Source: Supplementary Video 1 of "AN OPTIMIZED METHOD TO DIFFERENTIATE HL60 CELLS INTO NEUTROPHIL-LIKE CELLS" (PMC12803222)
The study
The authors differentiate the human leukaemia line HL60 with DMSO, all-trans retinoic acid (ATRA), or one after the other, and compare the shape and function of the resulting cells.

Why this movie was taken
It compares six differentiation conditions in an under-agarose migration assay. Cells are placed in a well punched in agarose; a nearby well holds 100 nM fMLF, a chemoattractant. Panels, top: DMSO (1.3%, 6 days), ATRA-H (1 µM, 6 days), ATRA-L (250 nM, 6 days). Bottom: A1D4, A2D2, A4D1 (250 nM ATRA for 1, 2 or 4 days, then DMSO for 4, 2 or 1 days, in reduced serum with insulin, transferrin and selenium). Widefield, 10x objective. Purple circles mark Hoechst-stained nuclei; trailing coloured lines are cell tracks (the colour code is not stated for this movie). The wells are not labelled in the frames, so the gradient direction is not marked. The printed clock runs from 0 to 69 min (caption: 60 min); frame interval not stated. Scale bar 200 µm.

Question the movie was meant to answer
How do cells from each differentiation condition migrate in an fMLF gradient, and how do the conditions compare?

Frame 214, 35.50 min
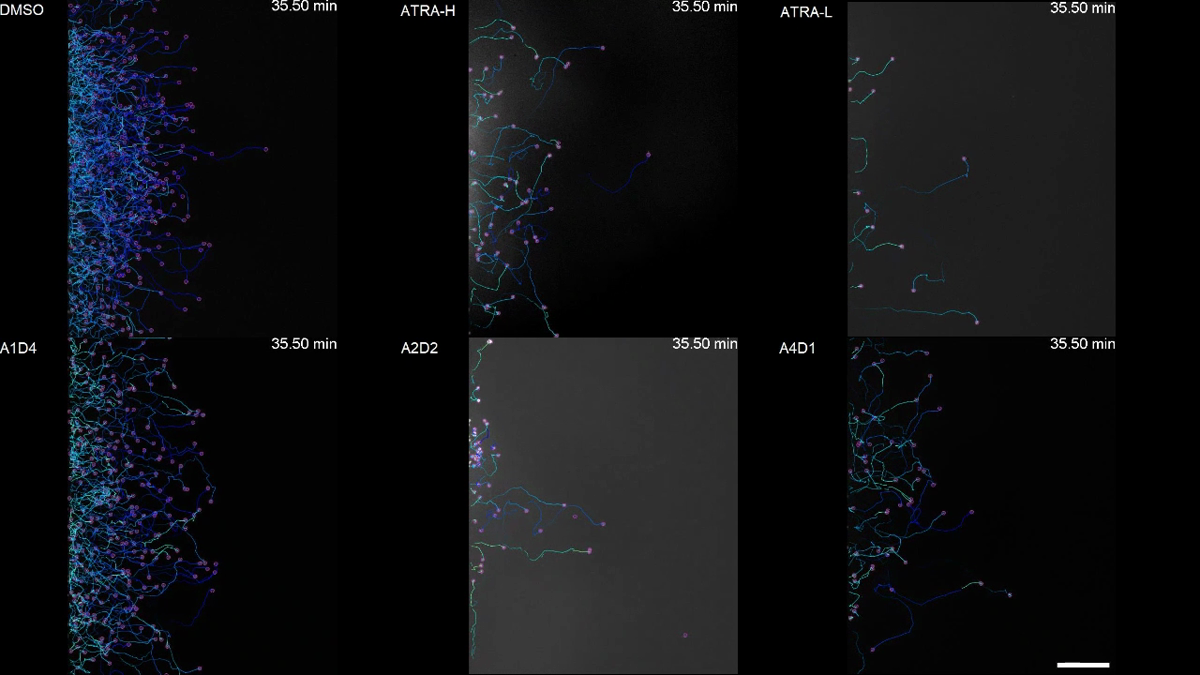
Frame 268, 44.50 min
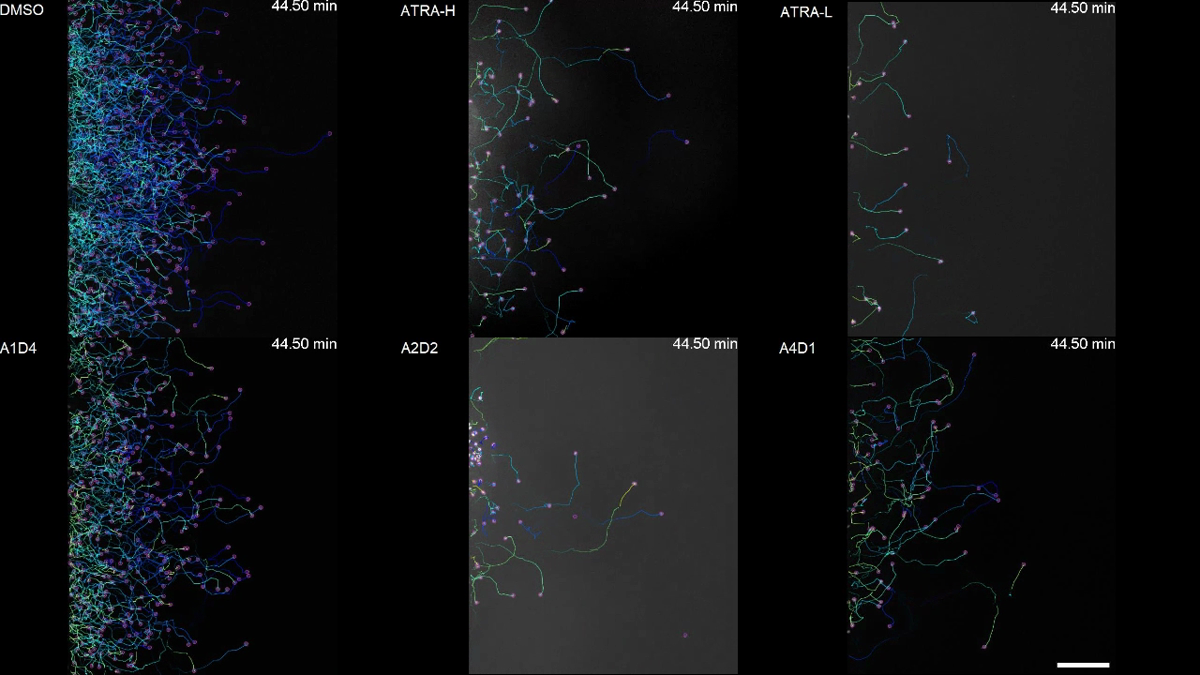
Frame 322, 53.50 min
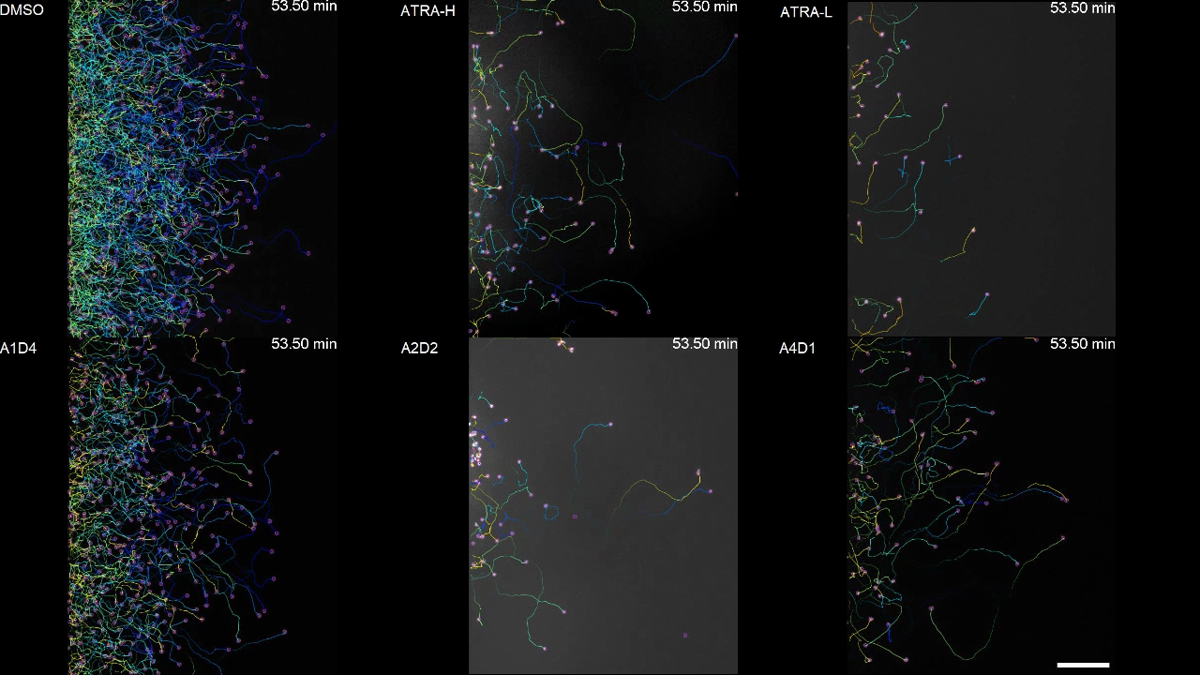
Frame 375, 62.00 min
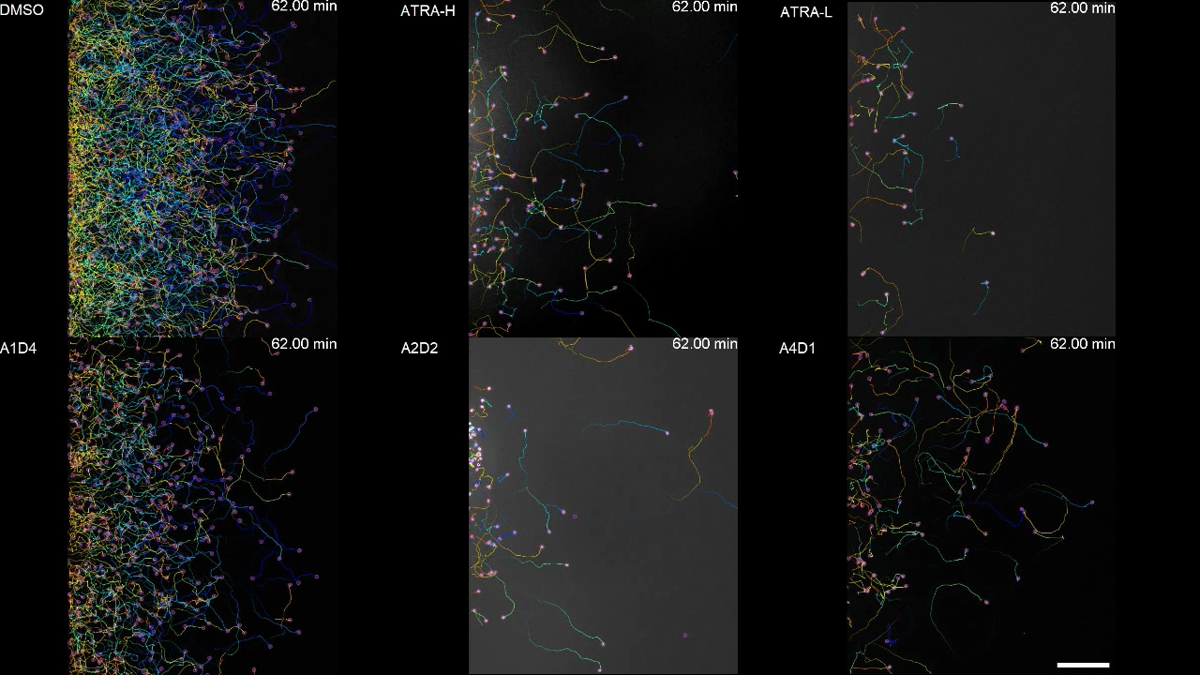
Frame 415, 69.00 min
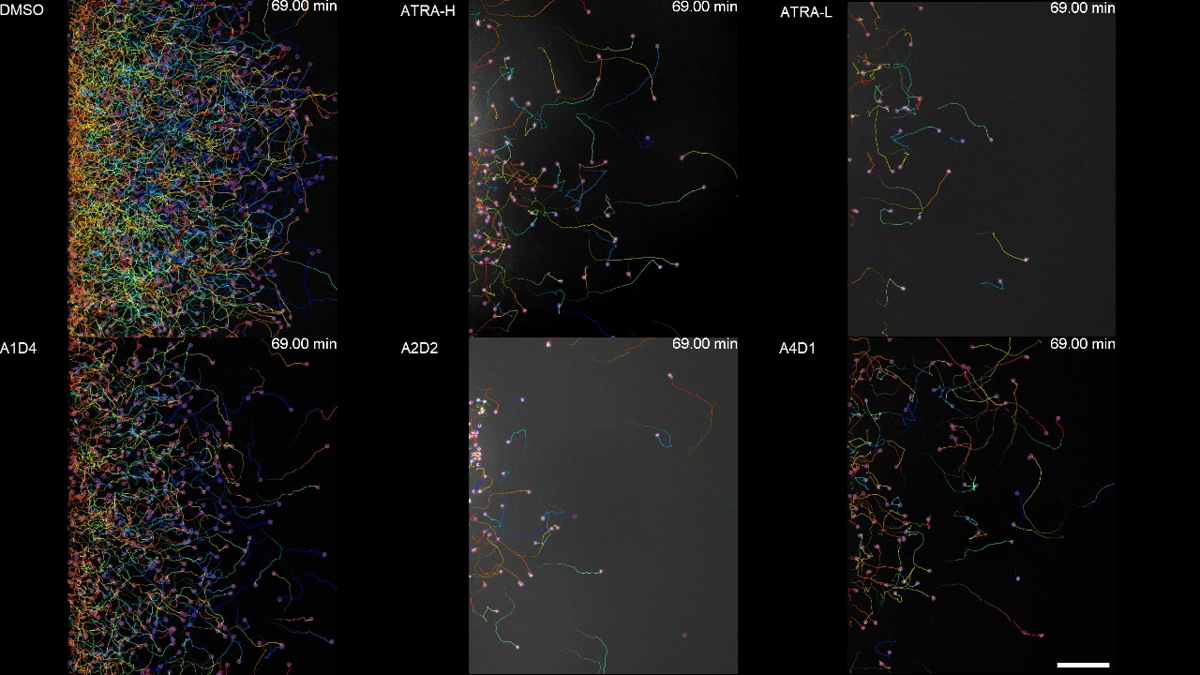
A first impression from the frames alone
Fast cells turn back deep in the gap, late and in several conditions. Seen: a DMSO cell enters from the far side at about 54.5 min and runs toward the crowd at about 30 µm/min. An ATRA-H cell runs back about 220 µm, A2D2 cells turn back by 69 min, and A4D1 cells return from about 57 min. Neighbours still run outward at similar speed. Known: neutrophil-like cells under a strong one-way fMLF cue should mostly keep heading up it. Inference: the motor is intact while the compass flips, through a flattened or saturated gradient, FPR1 desensitization or internalization, a competing relayed signal, or reverse migration. Similar timing in separate fields suggests a shared cause such as gradient ageing or time under fMLF, but late times are also when cells first reach this depth.

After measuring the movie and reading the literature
Far-out turn-backs look like mostly ordinary wandering
Some fast neutrophil-like cells do turn around far from their start, but of steps taken outward late in the movie, deep cells turned back in 53 of 531 and nearer cells in 165 of 1174, so the far zone does not make them turn more often, and why they turn was not tested.

What is missing comes first: there is no condition without fMLF, none with uniform fMLF and no image of the gradient, so no cause can be tested, and the gradient direction is inferred from the paper's layout. Each condition is one field.

The cells the first reader described are real. I tracked the marked nuclei. A DMSO cell enters from the far side at 54.5 min and runs toward the crowd at 30 µm/min, and an ATRA-H cell that had crossed the field from the left well comes back 218 µm. A2D2, A4D1 and also A1D4 have deep turn-backs. The cells keep moving fast, so the motor is intact.

The deep zone does not make outward cells turn more often. After 50 min, 53 of 531 outward steps beyond 600 µm turned back, against 165 of 1174 nearer the well. Of 94 long retreats, 73 began shallower than 600 µm and 51 before 50 min. A4D1 alone leans the other way (6 of 26 against 21 of 124) but cannot be resolved, and sustained retreats per outward minute are higher deep, for example 8 in 488 against 5 in 1448 min in A1D4. Tracks break more in the crowd, which hides long shallow retreats, but I cannot say by how much.

Time matters modestly. Turning back becomes commoner with clock time in all three groups, at all depths, and in 4 of 6 panels of the second movie near the well, including LTB4 and IL-8. The DMSO-fMLF panel did not show it clearly. Ageing and time since entry cannot be separated.

Guidance is weak in the ATRA-rich panels pooled and imperfect in DMSO and A1D4. A turning rule learned from shallow steps predicts the detected deep reversals: 10.0 against 10 in DMSO, 8.7 against 13 in A1D4. For the ATRA-rich panels an unbiased walk predicts 5.3 against 7, but it is too simple: it puts too few cells deep and too many retreats near the well. DMSO also goes backward late more than the rule allows, both shallow and deep.

One hint favours the reader. DMSO and A1D4 cells already heading back recover less often deep (12 of 46 against 106 of 235 steps; track bootstrap excludes zero), as fading guidance would give. Numbers are small, and the second movie still shows steering at 400-900 µm. A true flip toward the well is not shown.

Turning back in fMLP is already measured in HL60 cells: 7.5% of DMSO and 24.4% of ATRA cells in microchannels (PMC7804120).

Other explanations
1. Weaker guidance deep, by receptor or gradient saturation or desensitization (about 20% as a real contributor). FOR: backward-moving DMSO and A1D4 cells recover less often deep (12/46 v 106/235 steps; difference -0.19 [-0.33,-0.02], bootstrap by track); steering from 50 min falls with depth, DMSO 39, 16, 8 and A1D4 11, 11, 0 degrees per 2 min; the desensitization model in PMC3084714 predicts random orientation near a source. AGAINST: outward cells do not turn more often deep; media-2 A1D4-fMLF steers 23.4 ± 5.0 at 400-900 µm; straight fast cells are over-represented deep. Test needed, not possible here: tracer gradient, uniform fMLF.
2. Ageing of cells, gradient or gel, or relayed signal (about 40% as cause of the modest time effect). FOR: clock term in all three groups; late rise in 4 of 6 media-2 panels, including LTB4 and IL-8, so not fMLF-specific. AGAINST: in tracks with known entry time the clock term goes (DMSO -0.37 [-0.95,0.13]) and time since entry carries it in DMSO (1.32 [0.51,2.16]); A1D4 and ATRA-rich are unresolved (34-59 turn-backs). Relay untested.
3. Compass flip, repulsion or active reverse migration (under 5%). Needs steering toward the well. Only the deep late ATRA-rich bins are negative (A4D1 -16.7 [-34.0,3.5]; pooled -10.7 [-22.2,6.9]), both including zero, so not excluded there.
4. Cells from another well (about 5%). The ATRA-H returner is one linked track from the left well. The DMSO entrant may be the cell that left at 46.5 min, unproved; the model expects 0.7 [0-2] re-entries.
5. Tracking error: small deep, real in dense DMSO and A1D4 near the well.

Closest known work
Nearest, PMC7804120 (opened at passages): HL60 cells in tapered channels with fMLP; retrotaxis in 7.5% of DMSO and 24.4% of ATRA cells, persistent migration in 73% and 25%. Same: turning back within an fMLP gradient, in DMSO and ATRA HL60 cells. Differs: confined channels, no depth or time dependence. Left as new: only the open under-agarose setting, the modest time trend and the possible weaker deep recovery.
PMC8653704 (passages): review, reverse migration under fMLP, LTB4 and IL-8. PMC3084714 (passages): desensitization model, random orientation near the source; simulation. PMC12354650 (passages): concentration range of HL60 chemotaxis; control cells chemotax toward a 100 nM source. PMC9154114 (passages): neutrophil chemotaxis as drift plus correlated random motion; no turn-back test.

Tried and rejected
Detection threshold 12 missed dim DMSO nuclei, replaced by 7. Raw backward fraction by depth and time is confounded by selection and release from one edge. The logistic fit failed on a print error in a check and was rerun in a check. An unbiased walk was rejected for DMSO and A1D4: far too much early backward movement and too few deep cells. It is also quantitatively inadequate for the ATRA-rich panels, so my first claim that wandering alone accounts for them is withdrawn. Step-level Fisher for recovery (p=0.022) was replaced by a bootstrap by track.

